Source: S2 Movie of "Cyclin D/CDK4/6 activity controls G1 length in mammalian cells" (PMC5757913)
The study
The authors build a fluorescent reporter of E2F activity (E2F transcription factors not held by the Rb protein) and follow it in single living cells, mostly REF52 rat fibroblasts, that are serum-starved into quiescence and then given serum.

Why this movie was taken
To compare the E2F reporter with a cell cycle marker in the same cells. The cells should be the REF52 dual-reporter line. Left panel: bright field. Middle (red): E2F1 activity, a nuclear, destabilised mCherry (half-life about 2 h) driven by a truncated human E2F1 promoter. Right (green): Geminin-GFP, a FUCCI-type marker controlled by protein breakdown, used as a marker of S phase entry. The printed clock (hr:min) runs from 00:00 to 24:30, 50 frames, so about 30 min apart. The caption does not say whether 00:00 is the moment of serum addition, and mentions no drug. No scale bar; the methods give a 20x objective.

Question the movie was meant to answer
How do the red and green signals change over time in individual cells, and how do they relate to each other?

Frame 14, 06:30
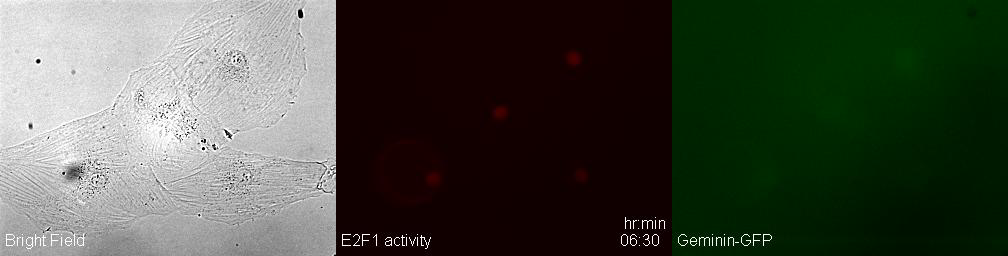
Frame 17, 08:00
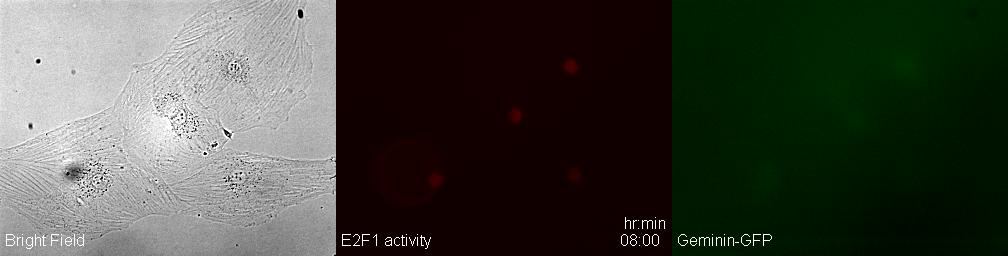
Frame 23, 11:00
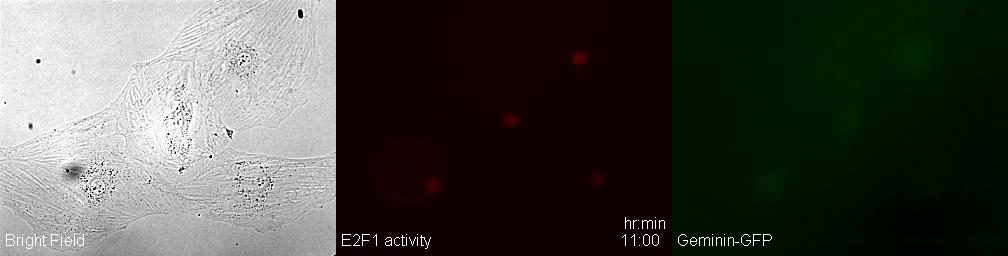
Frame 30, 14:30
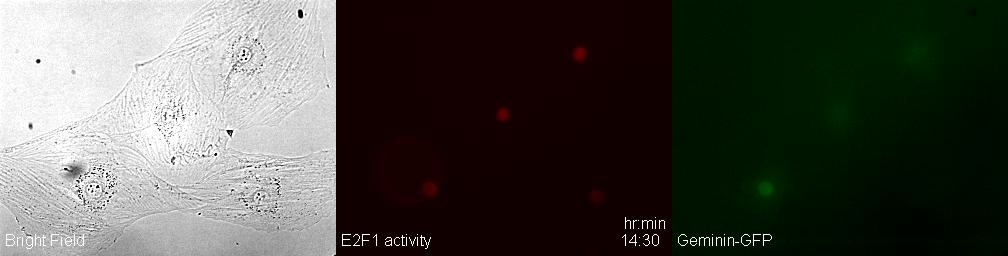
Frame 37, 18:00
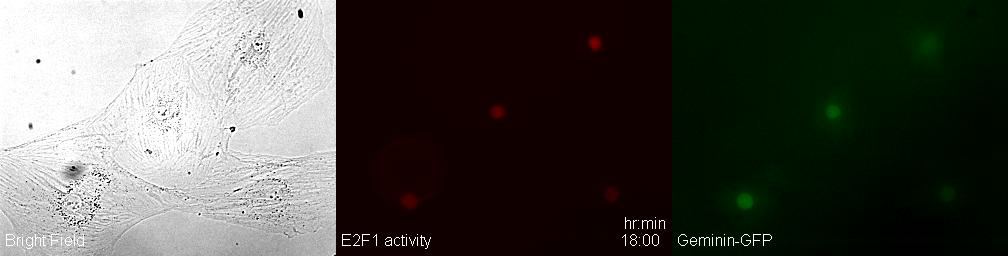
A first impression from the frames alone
Cell with the highest E2F1 reporter never forms a compact Geminin nucleus. Seen: the upper nucleus is among the first to rise (about 05:00), becomes the brightest in E2F1 reporter and reaches nearly three times its early level. It still shows only a broad, blurred Geminin-GFP patch at 24:30, while three dimmer neighbours gain compact nuclear Geminin at 13:00-17:00. Known: E2F output normally promotes cyclin E and Emi1, which help shut off APC/C-Cdh1. Inference: the cell may sit in a sustained E2F-on state in which Cdh1 stays active (low CDK2 or Emi1, high CKI, DNA damage). The plain alternatives are a Geminin-GFP construct that is silenced or weakly expressed, or a cell that was going to switch after the movie ended.

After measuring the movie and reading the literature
High-E2F cell without a clear Geminin rise
In one film of four cells, the one cell with the brightest E2F reporter showed no clear nucleus-specific Geminin rise in 24.5 hours while the other three did, but that cell may simply carry too little of the Geminin reporter, and the film cannot tell this from a real hold before S phase.

What cannot be tested comes first. The film has no S-phase marker besides Geminin-GFP and no proof that every cell can make it. The observation is 1 of 4 cells in one movie, and the other movie has no Geminin channel. The cause stays open.

REF52 fibroblasts leaving quiescence turn on E2F and then accumulate Geminin-GFP, once APC/C-Cdh1 stops destroying it. I tracked all four cells. The upper cell's E2F reporter starts level with its neighbours, rises from about 3.5 h and ends 2.4 times higher, the brightest of the four. With more gain its green shows a small nuclear spot from about 19 h, so 'only a broad patch' needs correcting. The spot brightens mostly in step with its cytoplasm: their ratio is 1.7-2.0 from 5 h on and 1.71 at the end, while in the other three cells it climbs from 1.3-1.6 to 4.4-6.2. When I added a tenth of the right cell's signal to the upper cell, the final ratio moved to 1.99, against a baseline of 1.74 +/- 0.09.

Some measurements go the other way. A template fit and a regression on red leave a small late nuclear excess. The upper baseline is higher than the neighbours' before onset, and Geminin-negative daughter cells vary from 1.08 to 1.87. Nuclear Geminin in this cell is therefore somewhere from none to about a fifth of the right cell's. There is no switch like the neighbours', but a weak signal is not excluded.

I favour a cell with little or no working reporter. The E2F line was cloned, but for the added Geminin virus the Methods report infection only, and the positive cells already differ threefold in plateau. A late switch is possible, since some cells in Fig 2e peak at 27-32 h. A true hold with high E2F and active Cdh1 fits the idea of separate E2F and APC/C switches, but the reversing cells in PMC11236703 lose E2F and this one does not. The paper's data also lean against a common state of this kind: all 16 rows of Fig 2e show a Geminin pulse, and E2F-activated cells are at or above the EdU threshold.

The paper does not mention such a cell, and Fig 2e scales each cell to its own range, which would hide a very dim one. This is a fair caution about reading the dual reporter cell by cell, and a weak lead. APC/C inhibition or EdU in such cells would decide it.

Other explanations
1. Late switch, cut off by the end of film (about 20%). For: Fig 2e has cells whose Geminin peaks only at about 27-32 h; the clock's start relative to serum is not stated. Against: red rose from about 3.5 h, and PCNA puncta appear within 150 min of E2F onset in all 47 scored cells (S5 Fig); the ratio bump at 17-21.5 h does not grow.

2. Sustained E2F-on state with APC/C-Cdh1 still active (about 15%). For: highest reporter of the four, no clear nuclear GFP, no division; cells can stall or go back before APC/C-Cdh1 is inactivated. Against: 1 of 4 cells, no CDK2, EdU, p21 or pRb readout; published reversing cells lose E2F activity, this one keeps it. Cdh1, Emi1, CKI and DNA damage are all untested.

3. Weak but real Geminin-GFP in a cell that did enter S phase (about 15%). For: template component about 13, red-only excess about 8. Against: ratio back to 1.71 at 22-24.5 h, where adding 10% of the right cell's signal would give 1.99; the bump coincides with a background bump.

4. Red bleed-through explains the spot: partial at most. The pooled neighbours' trend predicts about 4.5 counts at the upper cell's red level, against 15-18 seen. No single-colour control exists in the files, so this is an extrapolation.

5. Focus or display hiding a compact nucleus: rejected; red nucleus and nucleoli are sharp and neighbours in the same frames are compact.

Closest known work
Nearest: PMC11236703 (opened by passages). Live E2F and CDK2 reporters in MCF-10A show a reversible primed G1 state of intermediate E2F, where cells stall and some return to quiescence. Same: E2F on before commitment. Differs: there E2F is intermediate and falls in reversing cells; here the reporter is the highest of four cells and stays up, and CDK2 is not measured. What is left as new: one cell keeping high E2F reporter without a clear Geminin rise, cause unknown.
PMC7213986 (opened by passages): CDK4/6, CDK2 and Geminin-based APC/C reporters; stress can reverse entry until APC/C-Cdh1 is inactivated. No cell with lasting high E2F and no Geminin in the passages read.
PMC5983510 (opened by passages): model with separate Rb-E2F and APC/C-Cdh1 switches; makes the reader's state possible in principle.
PMC6649667 (Cappell 2016): tried, not in the open collection. PMC7576148: seen only in search, not opened.
For reporter failure, searches found general transgene silencing papers (e.g. PMC5554207, not opened), not a case with this line.

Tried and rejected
Nucleus-minus-ring difference: suggests a weak late rise, but grows with overall patch brightness; replaced by a ratio, which finds 3 of 3 visible switches and was tested by adding known signal. Template regression: late sharp component about 13 against a null sd of 1.3, but frame scatter is large and the null has no thick cell; kept as evidence for weak Geminin, not proof. Regressions on red and on cytoplasm disagree: excess over red alone, little over cytoplasm by the end. My first limit, 'under a tenth of the dimmest neighbour', held only for one choice of baseline and is widened to 0-20% of the right cell. Nuclear area grows in upper (125 to 163 px), right and left but not middle, so it does not mark S phase. S1 movie peaks cannot test Geminin.

